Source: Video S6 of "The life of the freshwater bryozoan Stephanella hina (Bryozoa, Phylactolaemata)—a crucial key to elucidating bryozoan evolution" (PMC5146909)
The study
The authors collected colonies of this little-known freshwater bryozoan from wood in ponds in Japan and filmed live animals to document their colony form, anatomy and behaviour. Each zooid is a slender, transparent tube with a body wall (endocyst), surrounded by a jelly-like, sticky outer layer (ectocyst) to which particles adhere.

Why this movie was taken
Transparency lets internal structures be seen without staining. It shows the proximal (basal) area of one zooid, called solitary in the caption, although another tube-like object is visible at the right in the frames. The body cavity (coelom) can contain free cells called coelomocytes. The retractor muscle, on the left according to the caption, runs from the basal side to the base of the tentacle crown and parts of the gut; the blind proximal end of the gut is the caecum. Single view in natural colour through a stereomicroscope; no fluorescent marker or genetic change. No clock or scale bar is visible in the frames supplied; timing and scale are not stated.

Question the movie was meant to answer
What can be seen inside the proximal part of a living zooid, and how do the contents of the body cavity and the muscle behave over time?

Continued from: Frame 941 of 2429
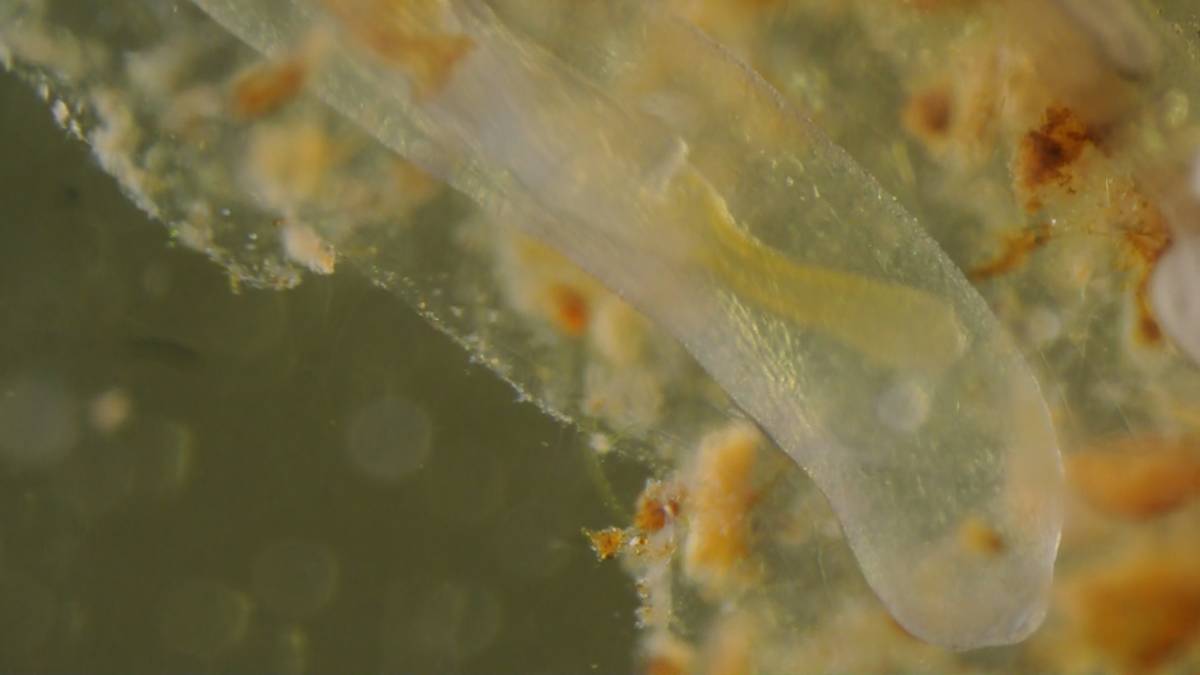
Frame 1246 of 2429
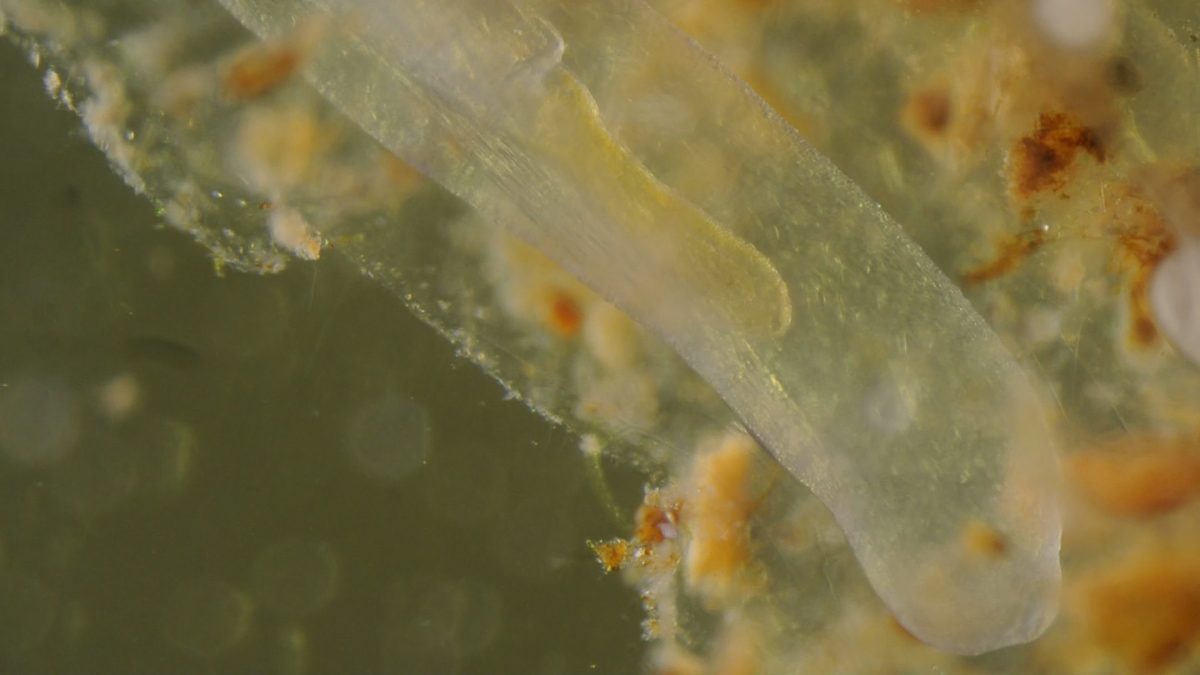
After the fast withdrawal, the polypide rests, then begins a slow return outward. The caecum first swings from the far wall back to mid-coelom and straightens, its tip dipping slightly basally as the bend relaxes. The crown base and the pale fold at the upper end of the caecum start outward first, about a third of the way through the interval; the caecum tip follows somewhat later, so slack in the gut is taken up before it moves. From then on fold and tip glide away from the base together, and the crown base leaves the view. On the retractor side, the bunched streaks give way distally to straighter parallel fibres, as expected if the muscle relaxes and is drawn out. The tube, swollen after the withdrawal, loses about 4% of its width at mid-length, partly because the gut no longer presses on the free wall.

Specks on the free side of the gut drift toward the base even while the polypide rests, so the coelomic flow does not depend on gut movement. The round body stays put while the caecum tip overlaps it and leaves, so it lies in another plane, probably on or outside the wall.

In the neighbouring tube, the smaller whitish body re-enters view, travels away from the large one and turns from oval to round, as a flattened body tumbling in coelomic fluid would. It may be a developing statoblast, but that is a guess.

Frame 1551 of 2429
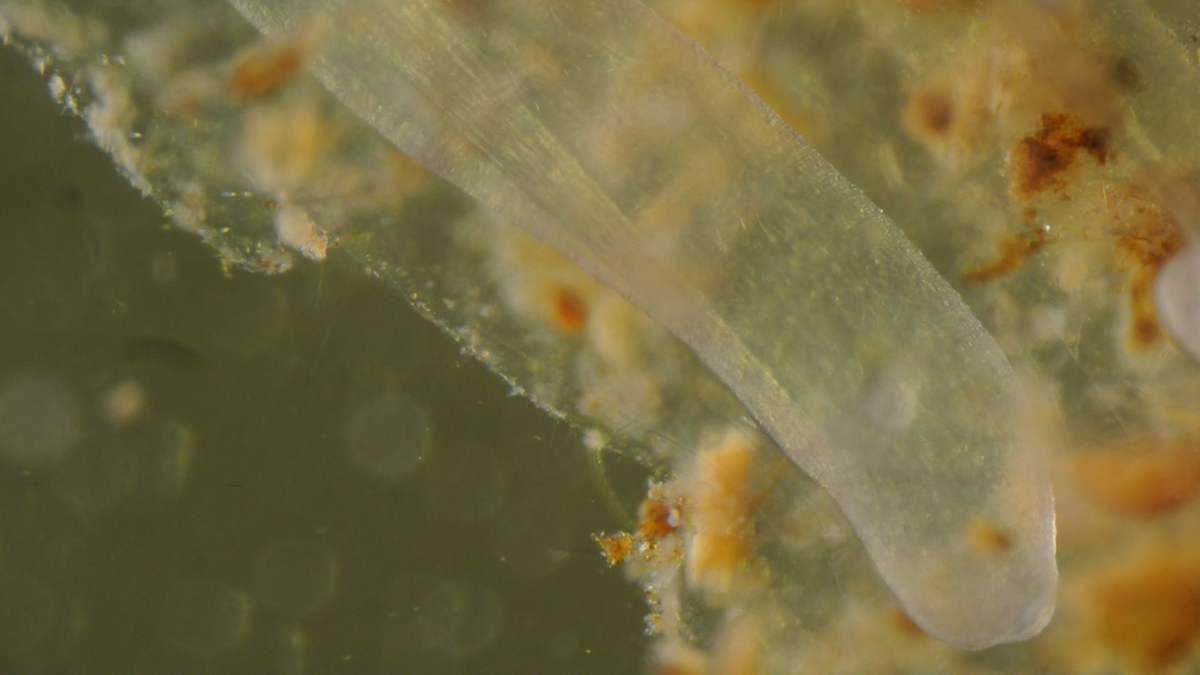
The polypide completes its slow re-protrusion past this region: the caecum glides away from the base without reversing, its blind tip smooth and rounded, and has left the view by the end. Having taken hundreds of frames, against five at most for the withdrawal, the outward trip supports the idea that a fast muscle pulls in and coelomic pressure pushes out. It also shows that the touch did no obvious harm and that the animal soon resumed extension, presumably to feed.

As the gut leaves, the retractor is exposed as a long band of straight, parallel fibres along the wall, with the bunched look largely gone, as expected if it relaxes and is stretched by the departing polypide. The tube narrows by a further 5% at mid-length and a little less nearer the base, mostly on the retractor side, as in the first protrusion. Circular wall muscle squeezing the coelom would do this, though passive recoil as contents move distally is also possible. The blind end draws in only slightly.

Specks in the vacated coelom drift basally, against the direction of the gut. Some of this may be fluid refilling the space behind it, but the same drift was present while the gut rested, so coelomocytes are probably carried by a continuing circulation. The neighbour's smaller body has drifted out of view again.

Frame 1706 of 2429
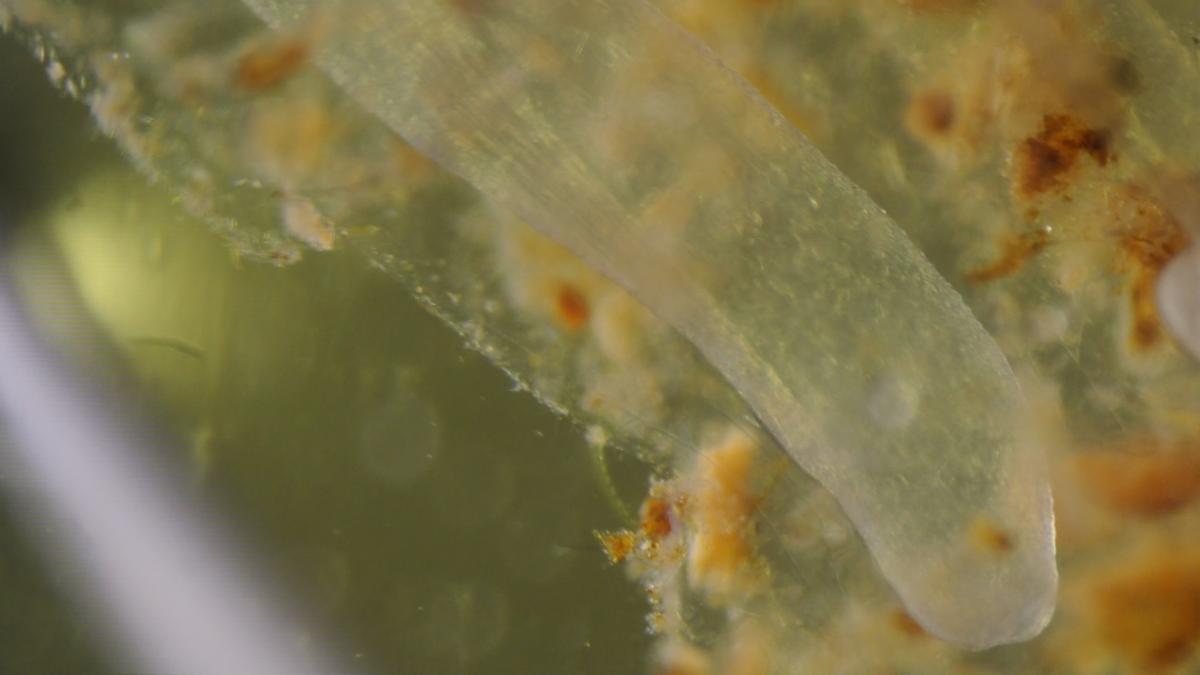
The zooid holds its polypide outward in an apparently calm, extended state until the needle returns for a second test. The caecum stays out of the basal coelom throughout, and the retractor keeps its straight, parallel fibres without bunching, as expected of a relaxed muscle. The tube keeps the narrow width it reached during re-protrusion and its rounded base barely changes, so holding the polypide out probably needs only steady wall tone, with no extra squeeze here.

Specks in the vacated coelom drift toward the base while the wall stays still and the gut is at rest out of view. This again fits coelomocytes carried in a standing flow, although no single cell can be followed around its route.

At the end the needle sweeps into the water beside the colony. The ectocyst and distal zooid nearest it shift slightly and blur, while the base stays put, so the soft jelly is probably being pushed by displaced water or by contact out of view. The polypide has not visibly withdrawn; either the stimulus has not reached threshold or the response has yet to begin.

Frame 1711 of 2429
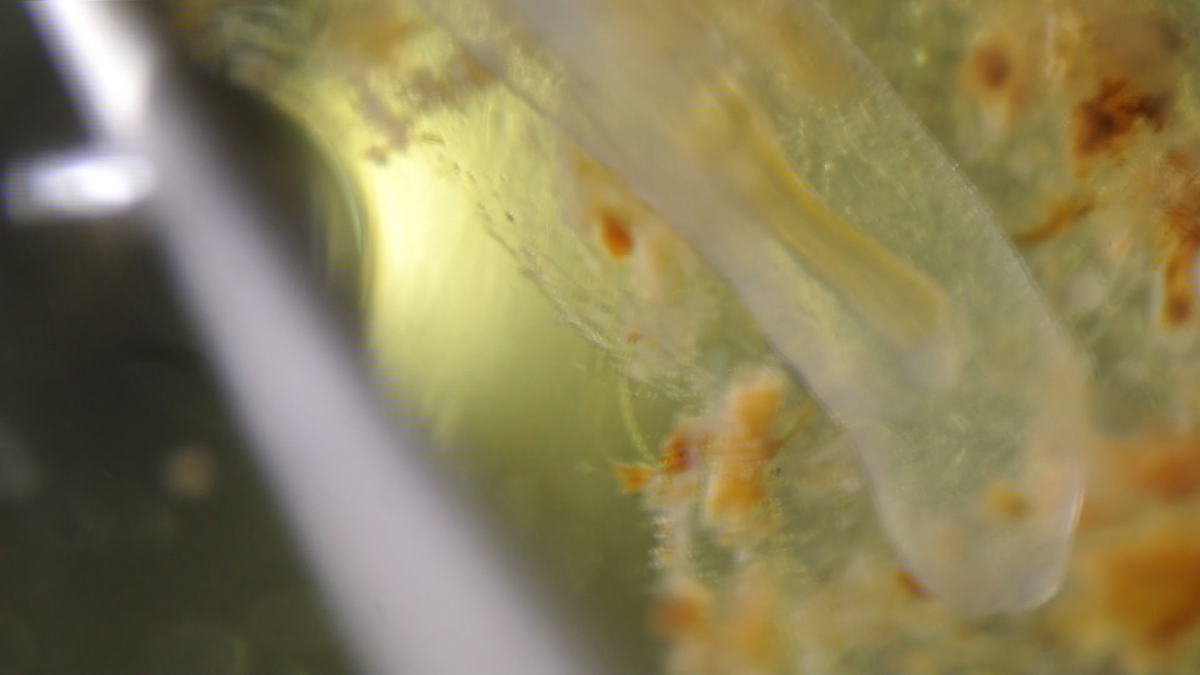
The touch has again triggered a fast withdrawal: within these five frames the yellow caecum, absent from the basal coelom a moment ago, is back, its blind tip well down toward the base. This time the needle is still in view, lying along the colony's edge, and the repeat after a second disturbance strengthens the case for an evoked defensive reflex over a spontaneous retraction. It also argues against a cut explaining the first quick return. The retractor probably did the pulling, but its side of the zooid is now a blurred pale band, so shortened fibres cannot be confirmed.

The needle also shifts the tissue itself. The base and ectocyst particles all move, those nearer the needle generally further, so the jelly seems to be sheared as well as carried along. The caecum's travel is much larger than this shift, so passive displacement cannot explain it. The endocyst keeps its rounded end, suggesting the wall took the sudden inward movement without collapsing. The caecum tip now overlaps the round body's expected position, so I cannot judge that body here.

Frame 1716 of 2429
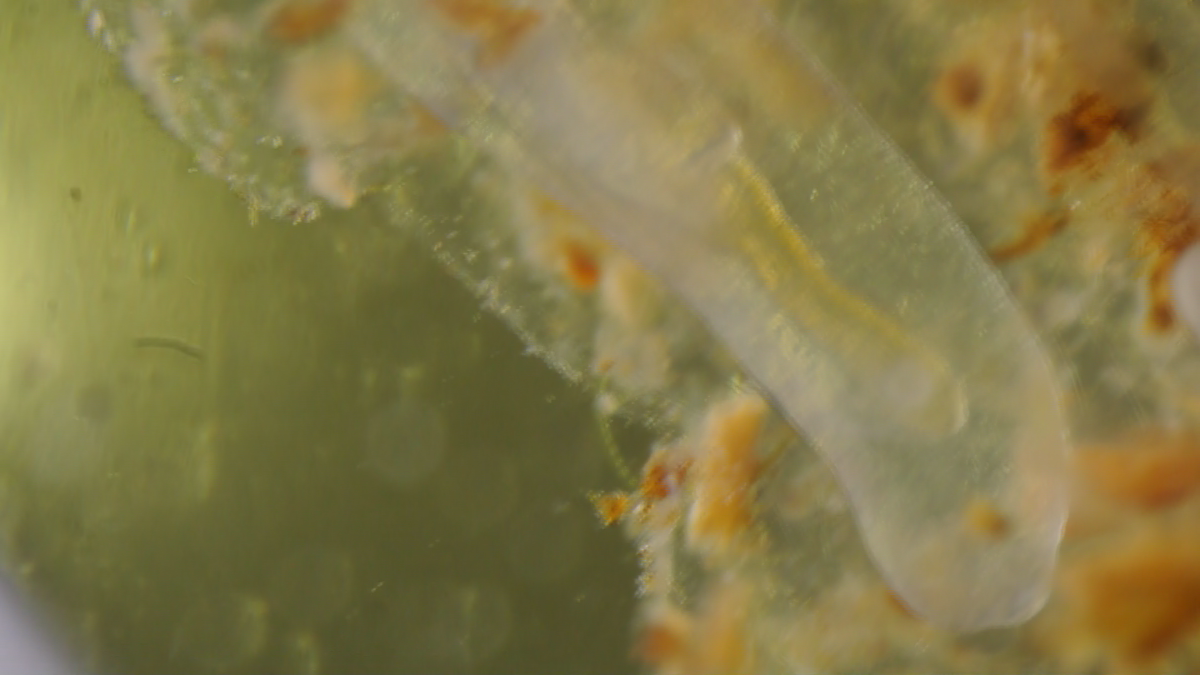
The zooid stays withdrawn while its soft coat springs back from the push. As the needle pulls away to the edge of the view, ectocyst particles shift back toward the open water, those on the needle's side nearly twice as far as those by the base. This graded return fits elastic recoil of sheared jelly, with some bulk movement of the colony. The endocyst travels with it and keeps its rounded blind end, so the tube shows no obvious damage or loss of pressure.

The caecum remains in the basal coelom despite the needle's retreat, so the withdrawal outlasts the push and is not just passive displacement. The reddish base of the tentacle crown is now distinct inside the tube at the distal edge of the view, confirming that the whole polypide was pulled in. The outline of the caecum's rounded tip is also clear, with the pale round body showing just inside it, overlapping in another plane. The gut may have settled slightly farther basally than the wall's shift explains, but sharper focus could account for that. The retractor probably remains shortened, although its side is a smooth pale band without resolvable fibres. No re-protrusion has begun.

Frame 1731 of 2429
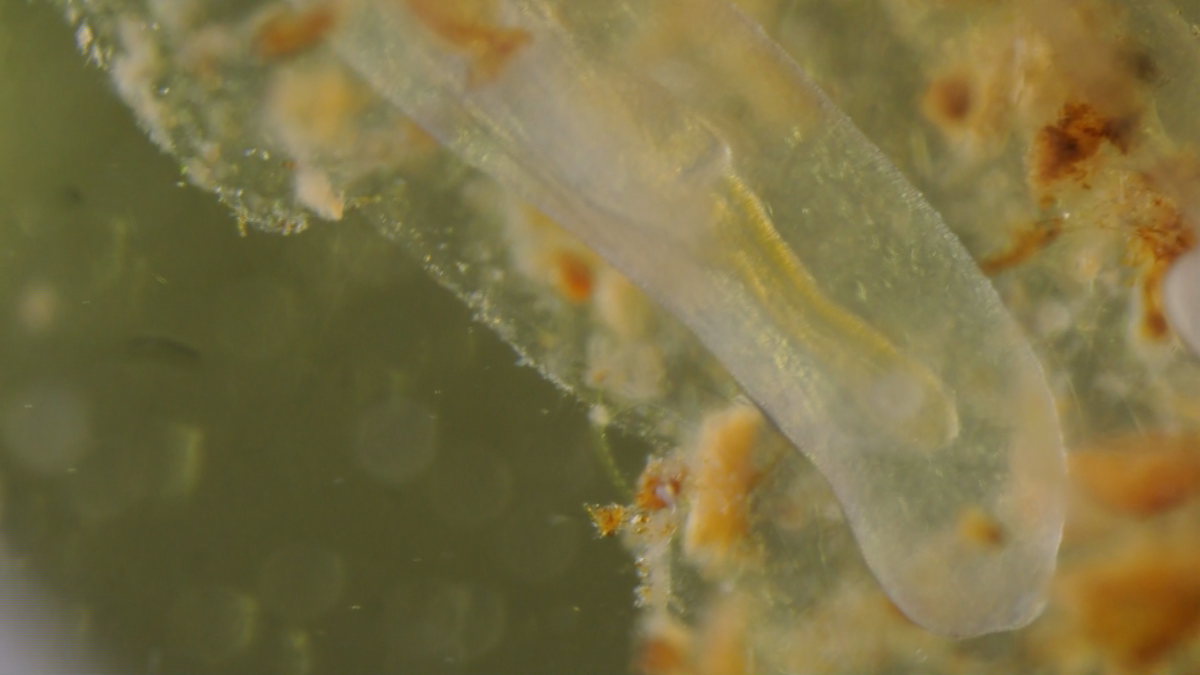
The zooid stays withdrawn while its coat goes on settling after the push. Ectocyst particles keep creeping toward the open water, those nearer the distal, needle-side margin somewhat further than those at the base. Most of this comes early in the interval, with little further change by the end. A slowing, graded return fits the last viscous part of the jelly's recoil, although slight movement of the whole colony could add to it.

The caecum, the pale fold at its upper end and the endocyst travel with this shift, and the gap between caecum tip and blind end hardly changes. The gut is therefore being carried along, with no new pull and no re-protrusion. The retractor probably stays shortened or is only beginning to relax. Faint lengthwise lines and glints reappear on its side, but sharper focus explains them as well as any change in the fibres. Coelomic specks also look crisper, without traceable flow. The rounded blind end still argues against lost coelomic pressure.

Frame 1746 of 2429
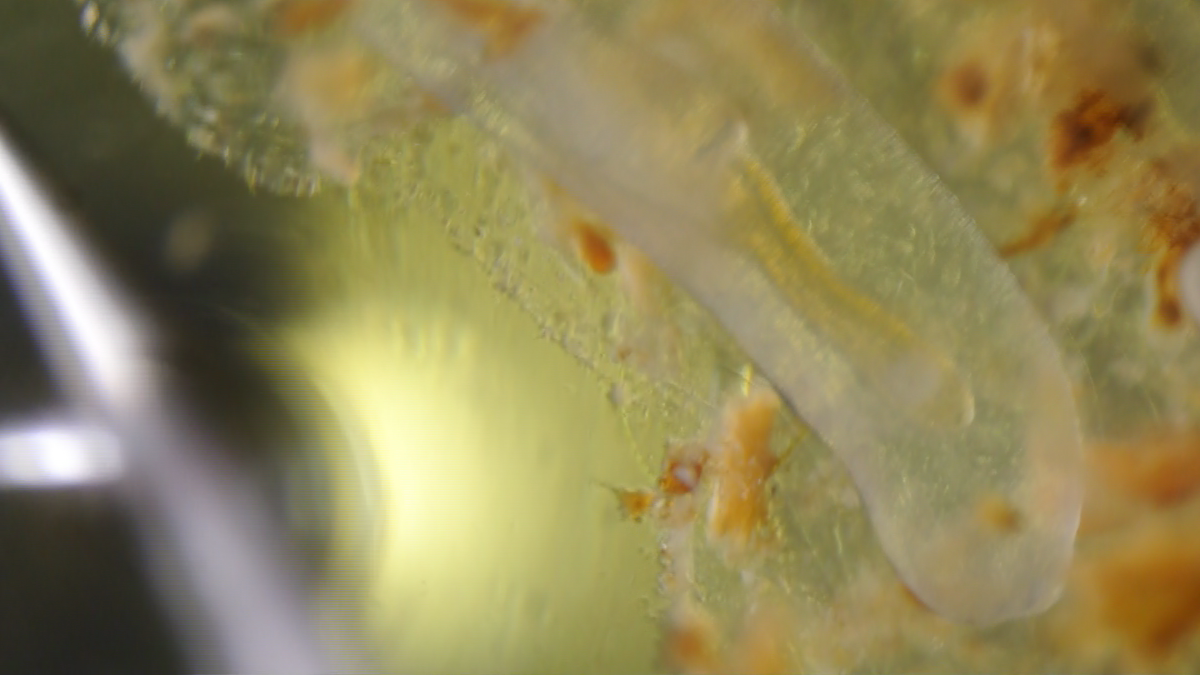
The zooid is already withdrawn when the needle returns for a third approach, and this time I see no further pull. For most of the interval the caecum, its upper fold, the crown base and the blind end hold still, with no re-protrusion. The needle then sweeps in beside the colony within a few frames, and the caecum stays in the basal coelom. The retractor is probably still shortened, leaving little travel for another withdrawal, so this does not show that the animal has stopped responding.

Wall, gut and ectocyst particles all shift away from the needle, the distal ones rather more than the base. The slightly wider gap beyond the caecum fits that graded shift. The jelly may be pushed by displaced water, but the curved bright rim beside the needle suggests a bent water surface, whose refraction could mimic part of the movement.

The round body still overlaps the caecum tip, so its movement cannot be judged apart from the gut's; the separate particle near the base shifts with the blind end. The brighter coelomic specks reflect changed lighting, so they say nothing about flow.

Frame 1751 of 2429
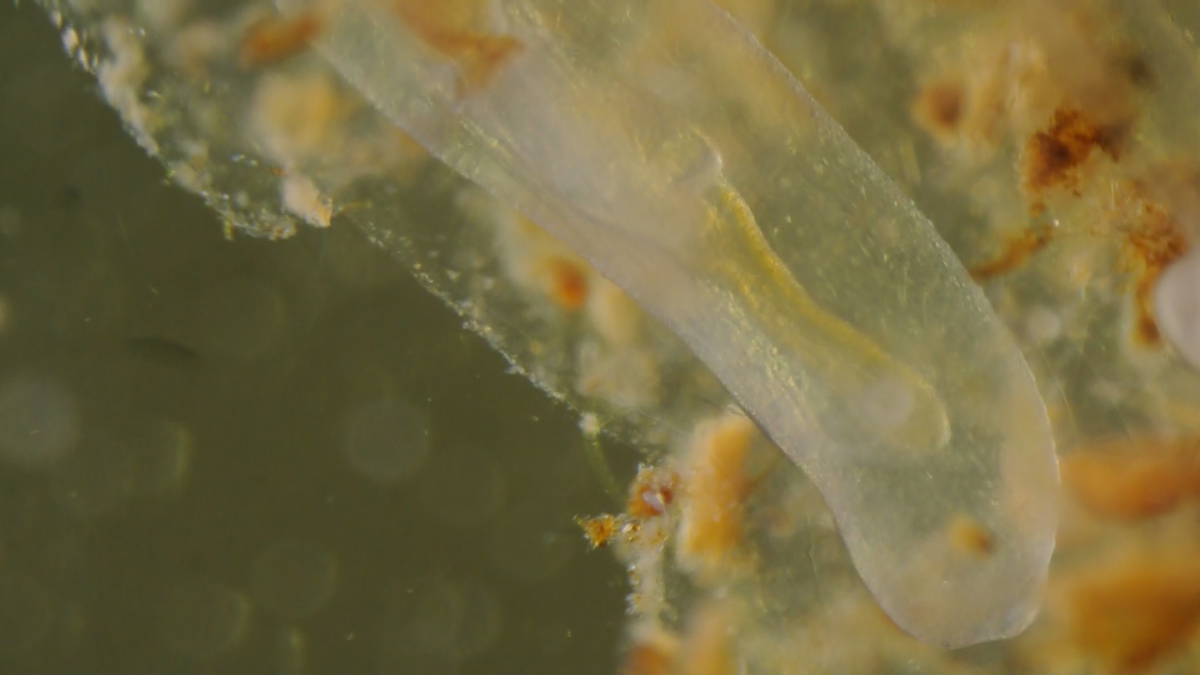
The zooid stays withdrawn through the third needle visit, and neither a further pull nor a re-protrusion begins. The needle is gone within the interval's five frames. Caecum tip, upper fold, the particle near the base and blind end then all move back by nearly the same amount, so the gap beyond the caecum hardly changes and the gut is simply carried along. The retractor probably remains shortened.

The whole area shifts back toward the open water, with the particles and ectocyst margin nearest the needle going somewhat further. Elastic recoil of the jelly could explain that gradient. However, most of the movement is shared across wall, gut and far-side particles, which points to the whole colony moving back or to refraction ending as the bent water surface flattened.

Glinting streaks reappear on the retractor side beside the caecum, probably fibres made visible by sharper focus and restored lighting, so they do not show relaxation. The endocyst keeps its smooth, rounded end, with no obvious damage or pressure loss.

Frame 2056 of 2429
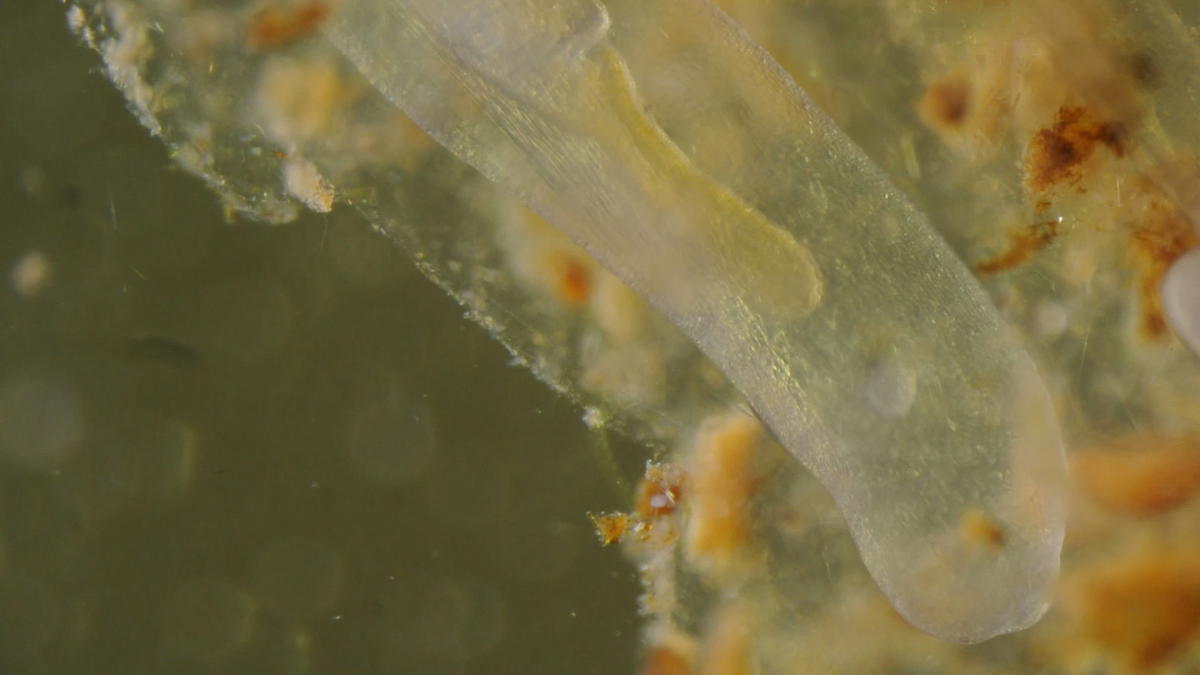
The polypide begins its second slow return outward. It stays withdrawn at first; about midway through the interval the reddish crown base slides distally and soon leaves the view, and the caecum starts creeping away from the base, then glides faster, its upper fold travelling nearly the same distance. This repeats the sequence after the first touch: pause, then gradual re-protrusion. The defensive withdrawal is therefore again reversible, despite the third needle visit.

On the retractor side, straight parallel fibres become distinct distally, while glinting streaks remain nearer the base. The muscle is probably relaxing and being drawn out, although the departing gut also exposes it. Coelomic pressure presumably drives the outward movement. The tube narrows by about 3% at mid-length, less than in the earlier protrusions and not nearer the base, so any wall squeeze here is slight.

Specks on the free side of the gut drift toward the base during the pause, again independently of gut movement. The pale disc over the caecum tip stays behind as the gut leaves. It is therefore the familiar round body, probably on or outside the wall.

